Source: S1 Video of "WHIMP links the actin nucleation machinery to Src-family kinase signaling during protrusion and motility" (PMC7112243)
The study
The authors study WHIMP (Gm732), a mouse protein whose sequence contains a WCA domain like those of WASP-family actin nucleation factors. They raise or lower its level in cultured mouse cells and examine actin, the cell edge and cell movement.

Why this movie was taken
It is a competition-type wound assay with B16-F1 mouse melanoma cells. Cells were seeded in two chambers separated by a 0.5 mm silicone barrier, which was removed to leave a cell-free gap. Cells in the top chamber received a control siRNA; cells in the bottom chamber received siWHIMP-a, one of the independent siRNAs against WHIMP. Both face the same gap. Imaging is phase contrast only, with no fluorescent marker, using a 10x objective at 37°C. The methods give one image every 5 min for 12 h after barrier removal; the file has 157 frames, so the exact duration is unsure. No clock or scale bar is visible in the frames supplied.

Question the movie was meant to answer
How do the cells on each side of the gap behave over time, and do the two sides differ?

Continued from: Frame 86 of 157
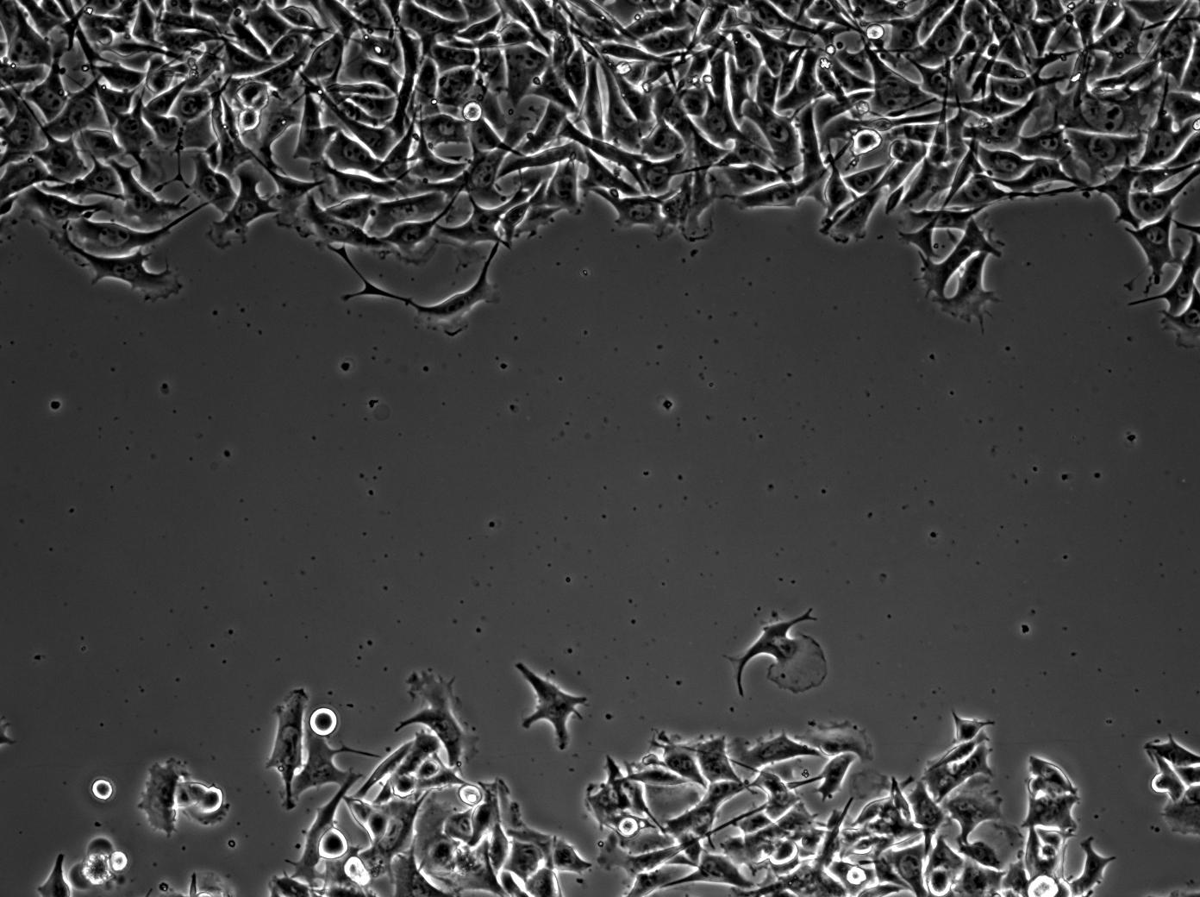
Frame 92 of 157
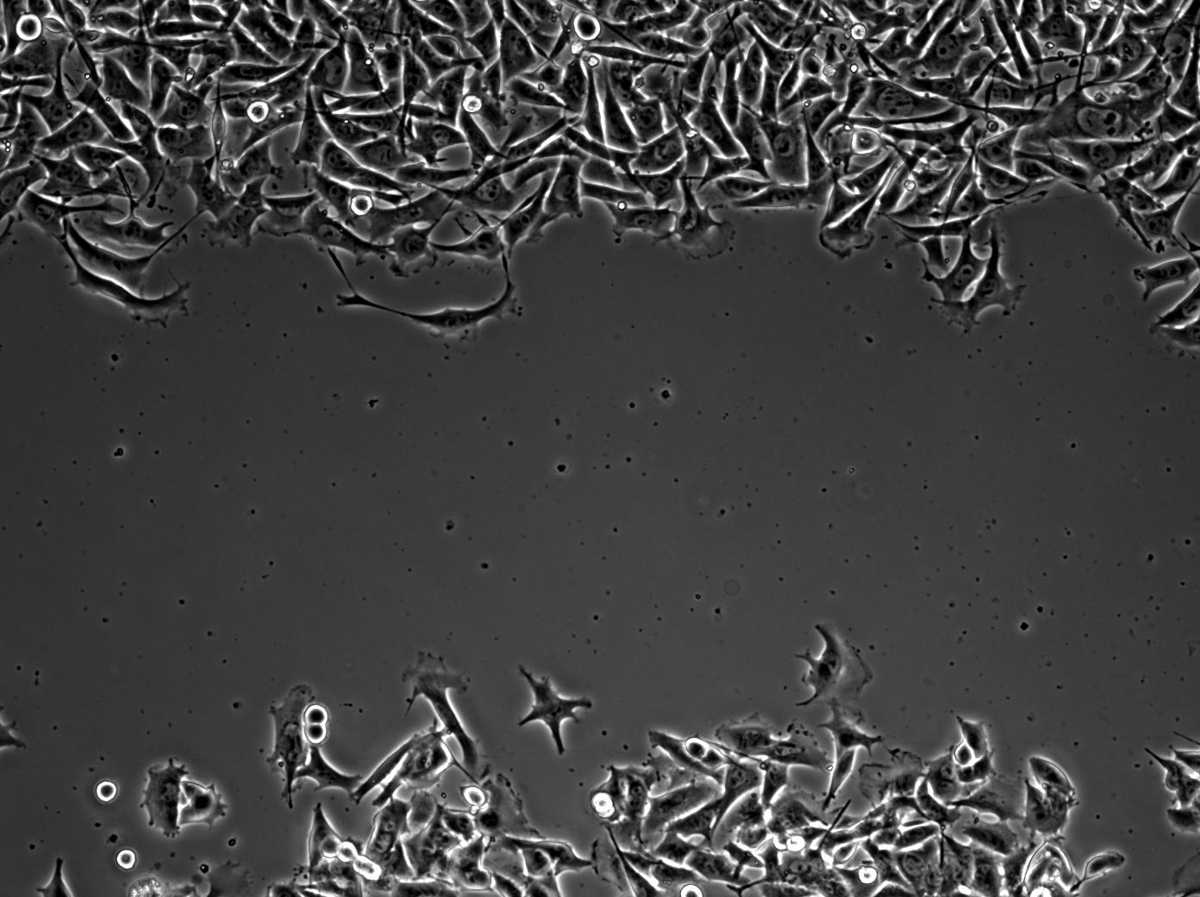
The WHIMP-depleted pioneer completes its turn: the new lamellipodium takes over, and the old front becomes the rear. Within about 10 minutes both concave arms are drawn in, leaving a crescent with the body tucked behind it, probably as myosin retracts the unused sides and Rac-driven assembly concentrates at one edge. The cell then travels along the gap and slightly homeward, but its smooth edge soon breaks into ruffles and points before re-forming as a sideways-facing crescent. A dominant front thus restores movement without gaining ground into the gap.

The other lone cell remains a spiky star and scarcely moves. In the left-hand knockdown cluster, one cell keeps its fan facing the gap while its body stretches behind, and another border cell in the central cluster extends outward on a long tail.

The long-rounded knockdown cell becomes a pair, resolving the earlier doubt in favour of mitosis. Among the controls, some leaders gain modestly, but the tethered one remains stretched and largely stalled.

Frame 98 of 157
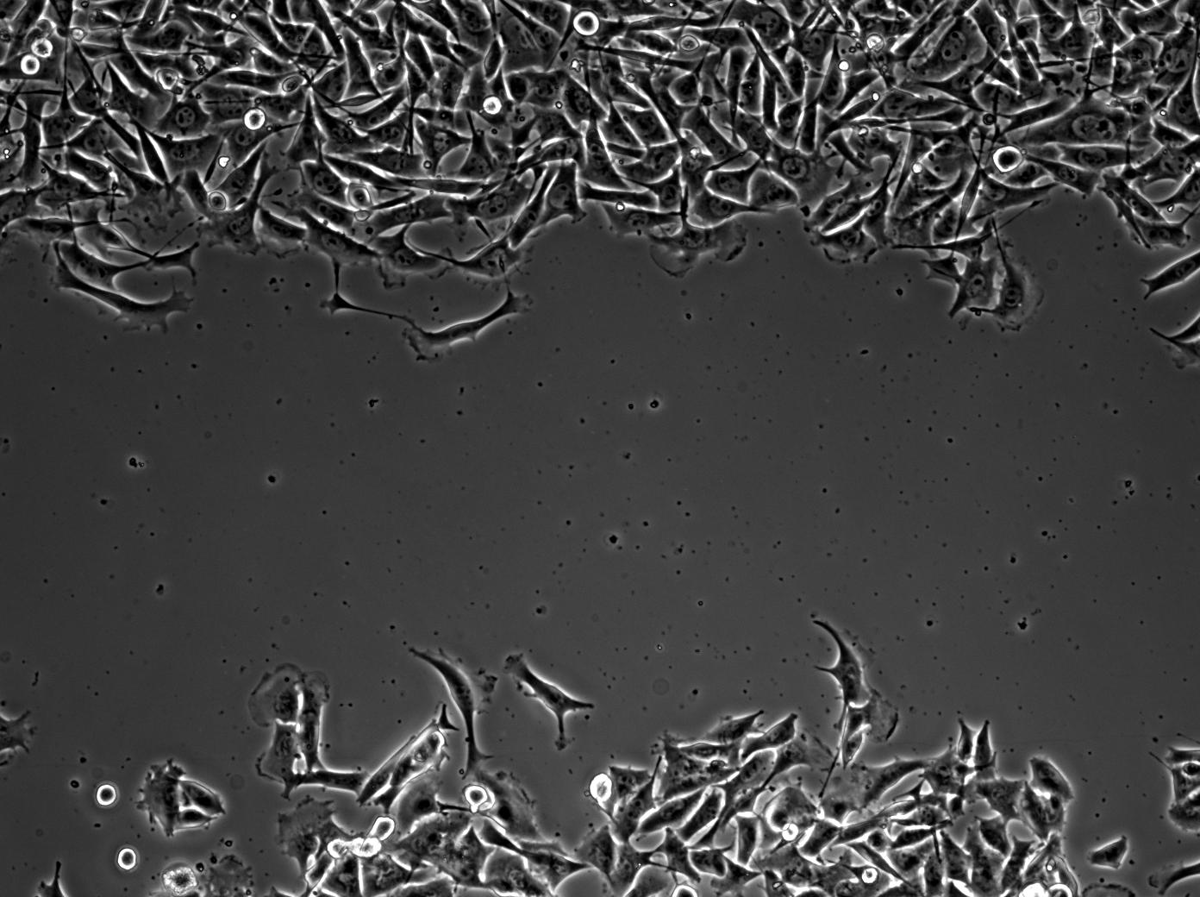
The WHIMP-depleted pioneer and the long-tailed border cell come into contact, and the pioneer loses its lamellipodium. The neighbour does most of the closing, extending outward while the pioneer's body stays almost still. Within 10–15 minutes of touching, the pioneer's crescent thins to a curved sliver, whereas the neighbour's fan swings onto the flank facing along the gap, away from the contact. Contact inhibition of locomotion, in which touching cells suppress protrusion at the contact and may repolarise away from it, could explain both changes, though earlier fans collapsed without contact.

In another knockdown cluster, the gap-facing fan slides onto one flank as its tip narrows to a point, leaving a spindle with sideways ruffles: polarity drifts again. The lone star partly repolarises, retracting some arms, elongating and widening one outward end, but barely travels.

The newly divided knockdown pair flattens within about 25 minutes, one daughter beside a broad fan, so poor spreading after division is not universal here.

The control leader stalled between foot and sheet draws its connection to the foot into a thread and shifts slightly outward, probably as traction overcomes that anchor. Other control leaders enlarge smooth fans facing the gap.

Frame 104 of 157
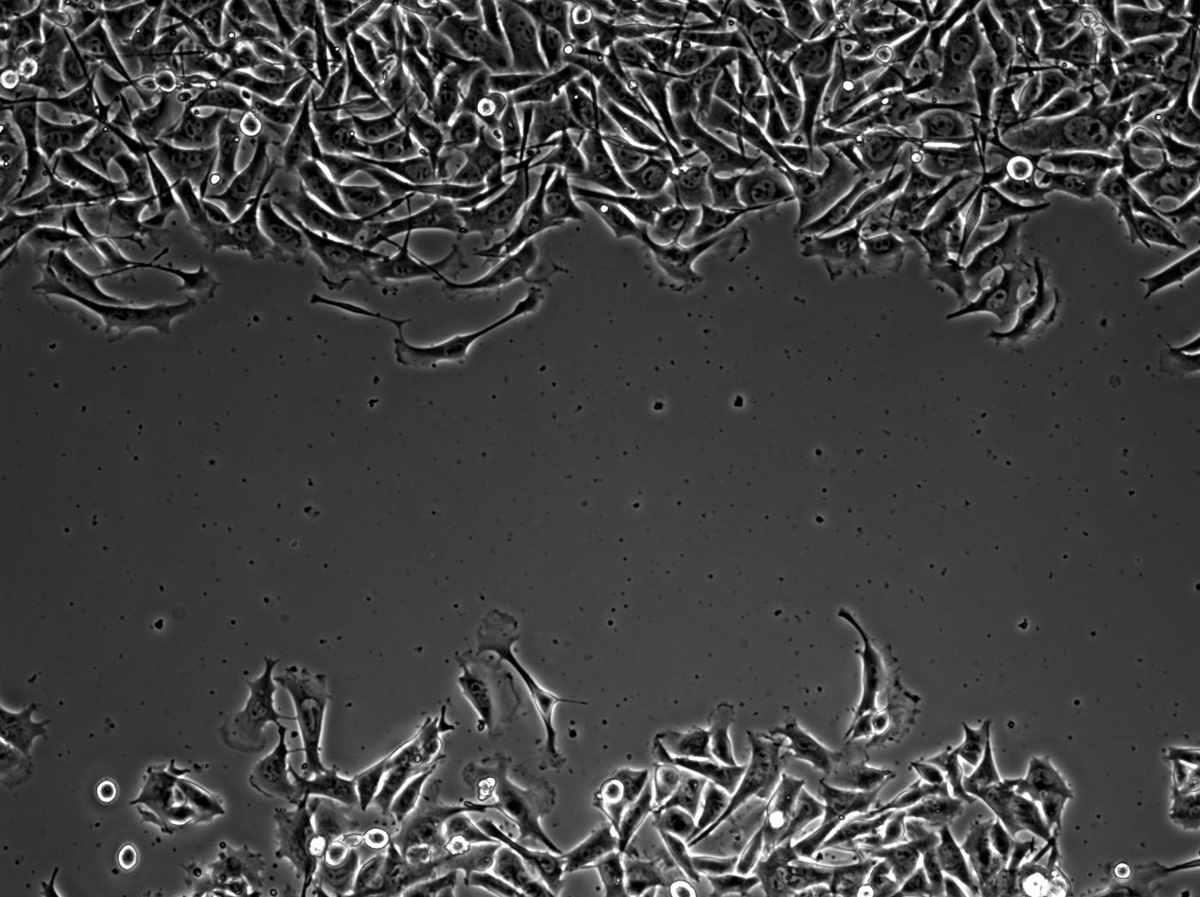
Two lone WHIMP-depleted cells rebuild dominant lamellipodia, but only one has so far freed its body. The former star steadily broadens its outward end into a ruffled fan over about 20 minutes, then stretches into a thin neck because its body and rear arm stay anchored. Beside it, the spindle grows its sideways ruffles into a broad lamellipodium, then abruptly loses its long tail and gathers behind that edge. Myosin tension probably overcame its rear adhesions. These two protrusions come into apparent contact yet persist, so contact alone does not always suppress them.

Where the pioneer met the long-tailed cell, the tail retracts and a wide lamella forms on the flank facing away; overlap obscures which cell owns it. A round knockdown cell nearby becomes lobed, perhaps blebbing or dying.

The tethered control leader's foot lets go of the sheet, leaving both as a free, stretched cell. Two other control fans narrow, yet the control front as a whole keeps its usual pace, so it does not depend on any one leader's edge.

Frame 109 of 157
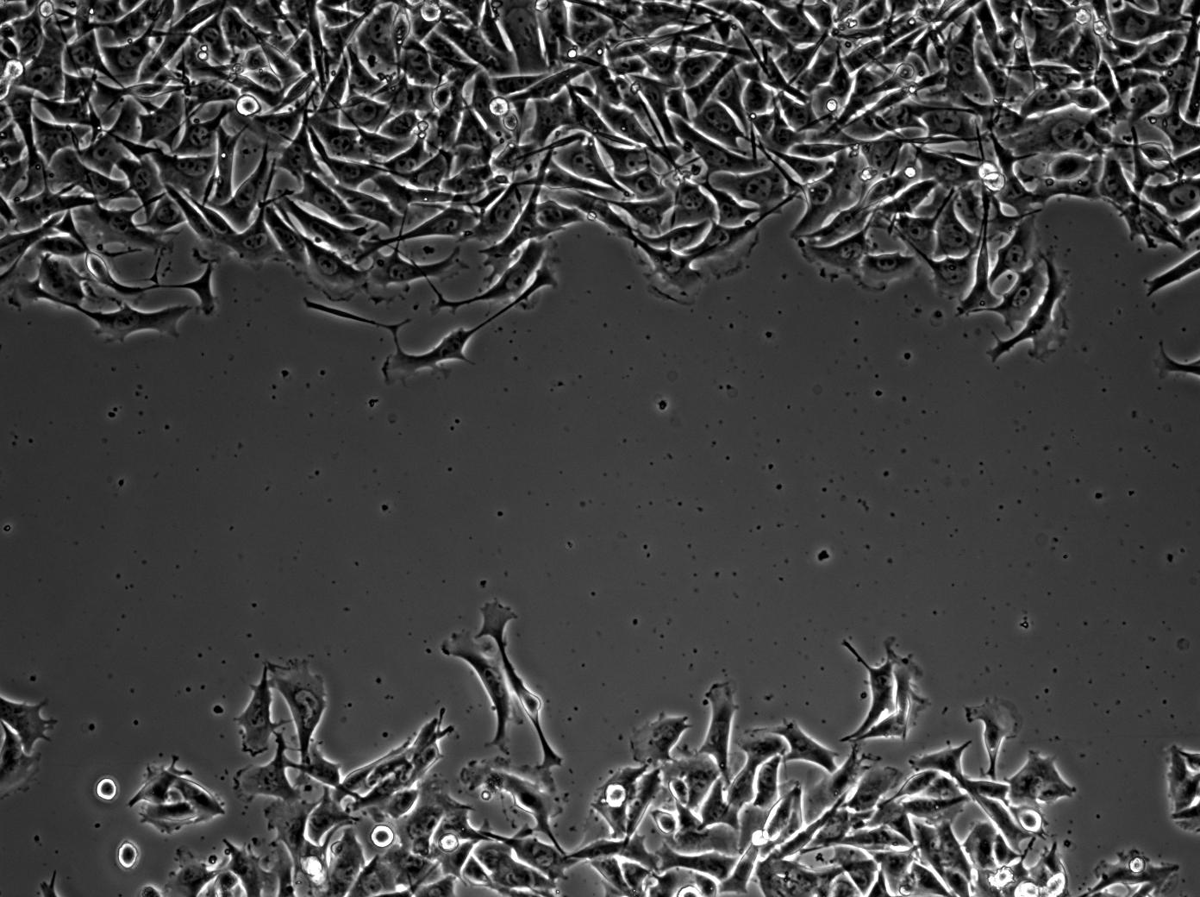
The two neighbouring WHIMP-depleted cells lose the broad lamellipodia they had just rebuilt. Within about 10 minutes, the former spindle loses the edge facing its neighbour, stretches alongside it and spreads a new tip toward the gap. This resembles contact inhibition after a delay, so the earlier persistence was only brief. The former star's fan shrinks to a forked tip while its rear stays anchored, suggesting that traction never overcame rear adhesion. In the pioneer's group, the long outward arm shortens and the ruffled flank narrows. Yet other border cells extend new fan-tipped protrusions outward, so initiation remains intact.

Among the controls, a follower slides a spindle-like process out of the sheet and reaches the leading pair within 10–15 minutes, so cells behind reinforce the leaders. Nearby, a long-rounded cell becomes a pair, evidently by division. The stretched free leader thins its sheet-side arm and bunches its body opposite, but gains little ground.

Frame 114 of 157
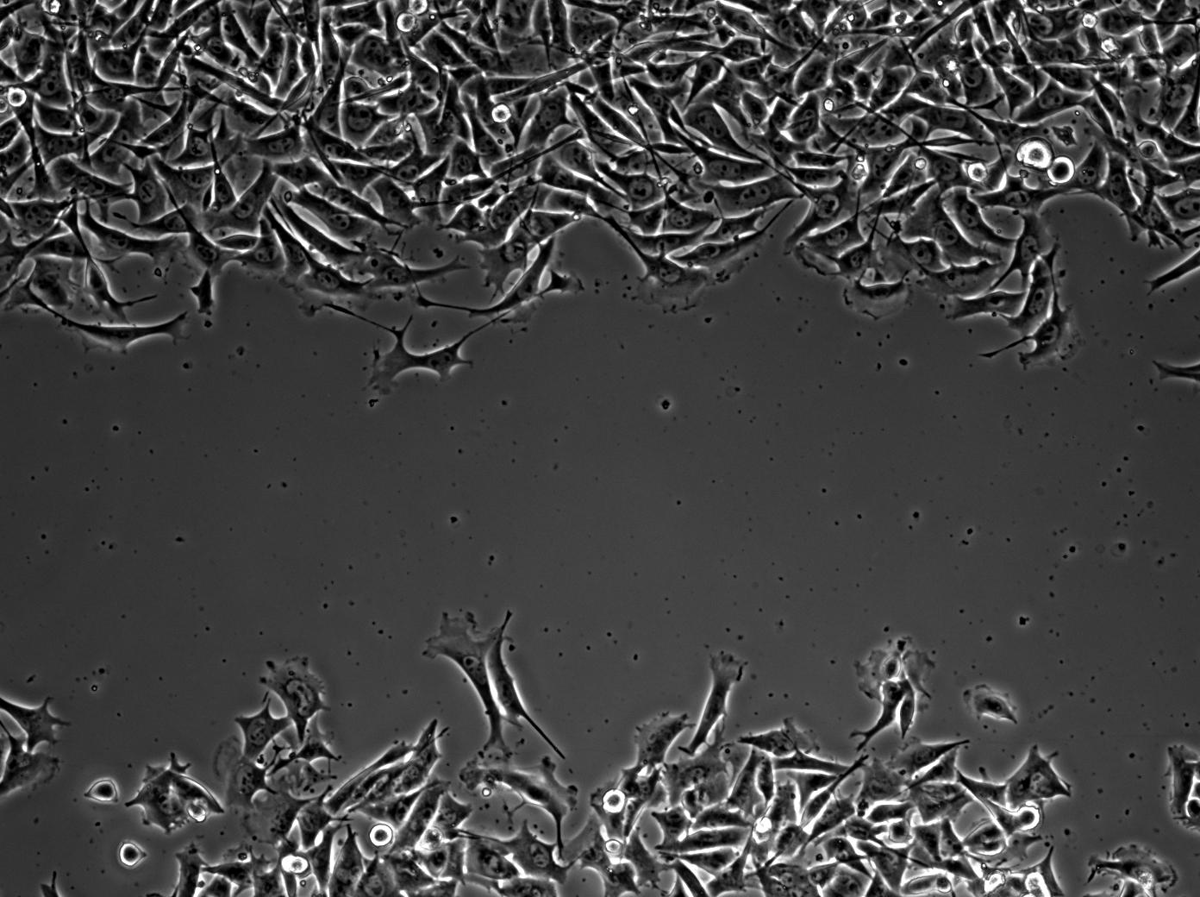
WHIMP-depleted border cells recover outward lamellipodia, showing that polarity loss in these cells is often temporary. In the neighbouring lone pair, the former spindle widens its tip into a ruffled, gap-facing fan, while the former star loses its forked tip to a spike; its body slides outward, yet its tail stays anchored. The group formed where the pioneer met its neighbour loses its long arm and spreads ruffled fans, and a border cell elsewhere lengthens outward behind its fan.

Another fan-bearing knockdown cell draws in its curved tail over about 10–15 minutes and ends up free, but as a compact cell with a reduced edge. Rear release again brings little progress without a strong front.

A control border cell spreads a fan that settles into a crescent and carries its body outward, whereas the tethered leader barely moves. Behind that front, a large flat control cell appears to contract abruptly within about 5 minutes into a vigorously blebbing mass, then becomes smooth and round. This probably marks dying, although mitotic rounding remains possible.

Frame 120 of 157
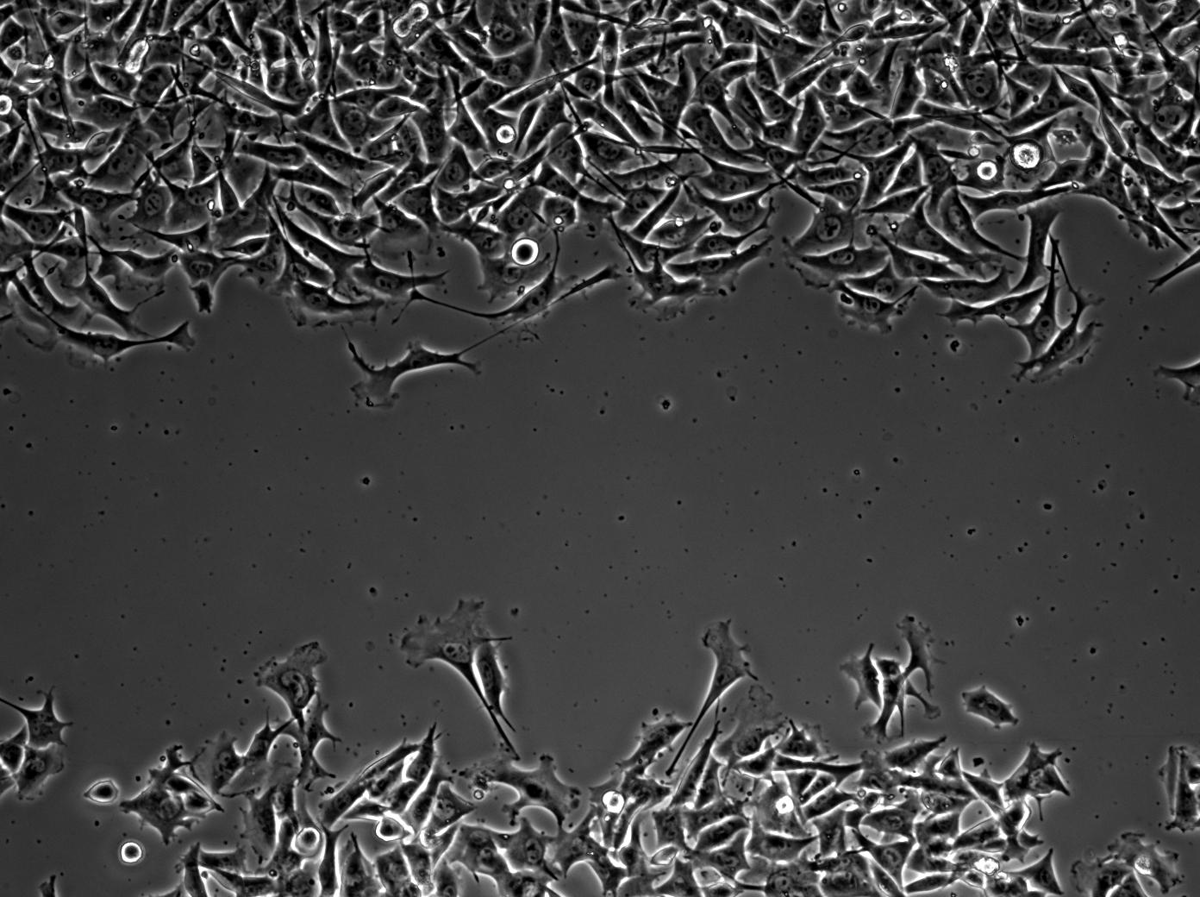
The WHIMP-depleted border cells now turn some protrusion into outward movement, limited by how long each edge lasts and how readily the rear lets go. In the lone pair, the former spindle widens its gap-facing fan and its body gathers behind it, leaving a long, thin tail still anchored. The former star at last shortens its trailing process and bunches beside it, without building a broad edge. Nearer the middle, another cell moves outward behind a fan, drawing its rear into a long tail, so rear release probably lags. Elsewhere a group's ruffled fans split into narrow arms, and the free compact cell becomes angular and barely moves.

Among controls, the recent crescent collapses within about 5 minutes as a follower arrives behind it; a nucleated body then occupies that front, probably the follower's. The tethered leader retracts one sheet-side arm yet gains little ground. A border control cell rounds smoothly over 15–20 minutes, probably entering mitosis. The recently contracted control cell is now rough and granular, favouring death over mitosis.

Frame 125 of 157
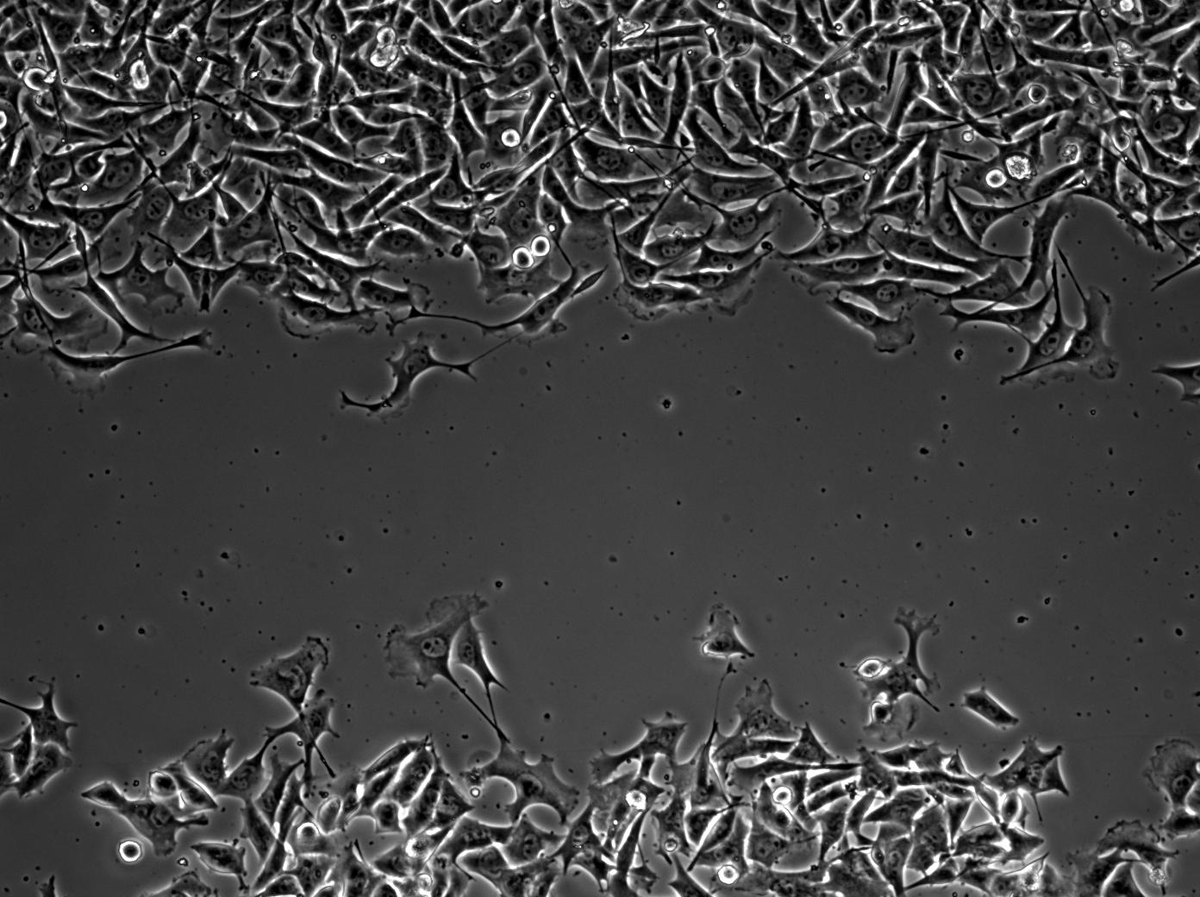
The WHIMP-depleted long-tailed cell finally frees its rear, which supports the view that release had been lagging. It holds its outward fan and taut tail for about 20 minutes, then the tail is gone within 5 minutes and the cell gathers into a compact triangle behind a reduced fan. Myosin tension probably overcame the last adhesions; the fan's tip has scarcely advanced, so the gain is mainly in the rear catching up. The lone pair keeps its broad fan, but both cells still trail anchored tails and gain little.

In the many-armed knockdown group, spiky arms contract over about 10 minutes into two phase-bright lobes, while a thin lamella spreads homeward. Whether this is partial detachment, cell rounding or one cell separating from another is unclear.

The rounded control border cell becomes a pair, confirming mitosis. The free control leader loses its fan to a narrow, curved arm and stalls, so unstable edges are not unique to depletion. Other control cells widen smooth fans into the gap.

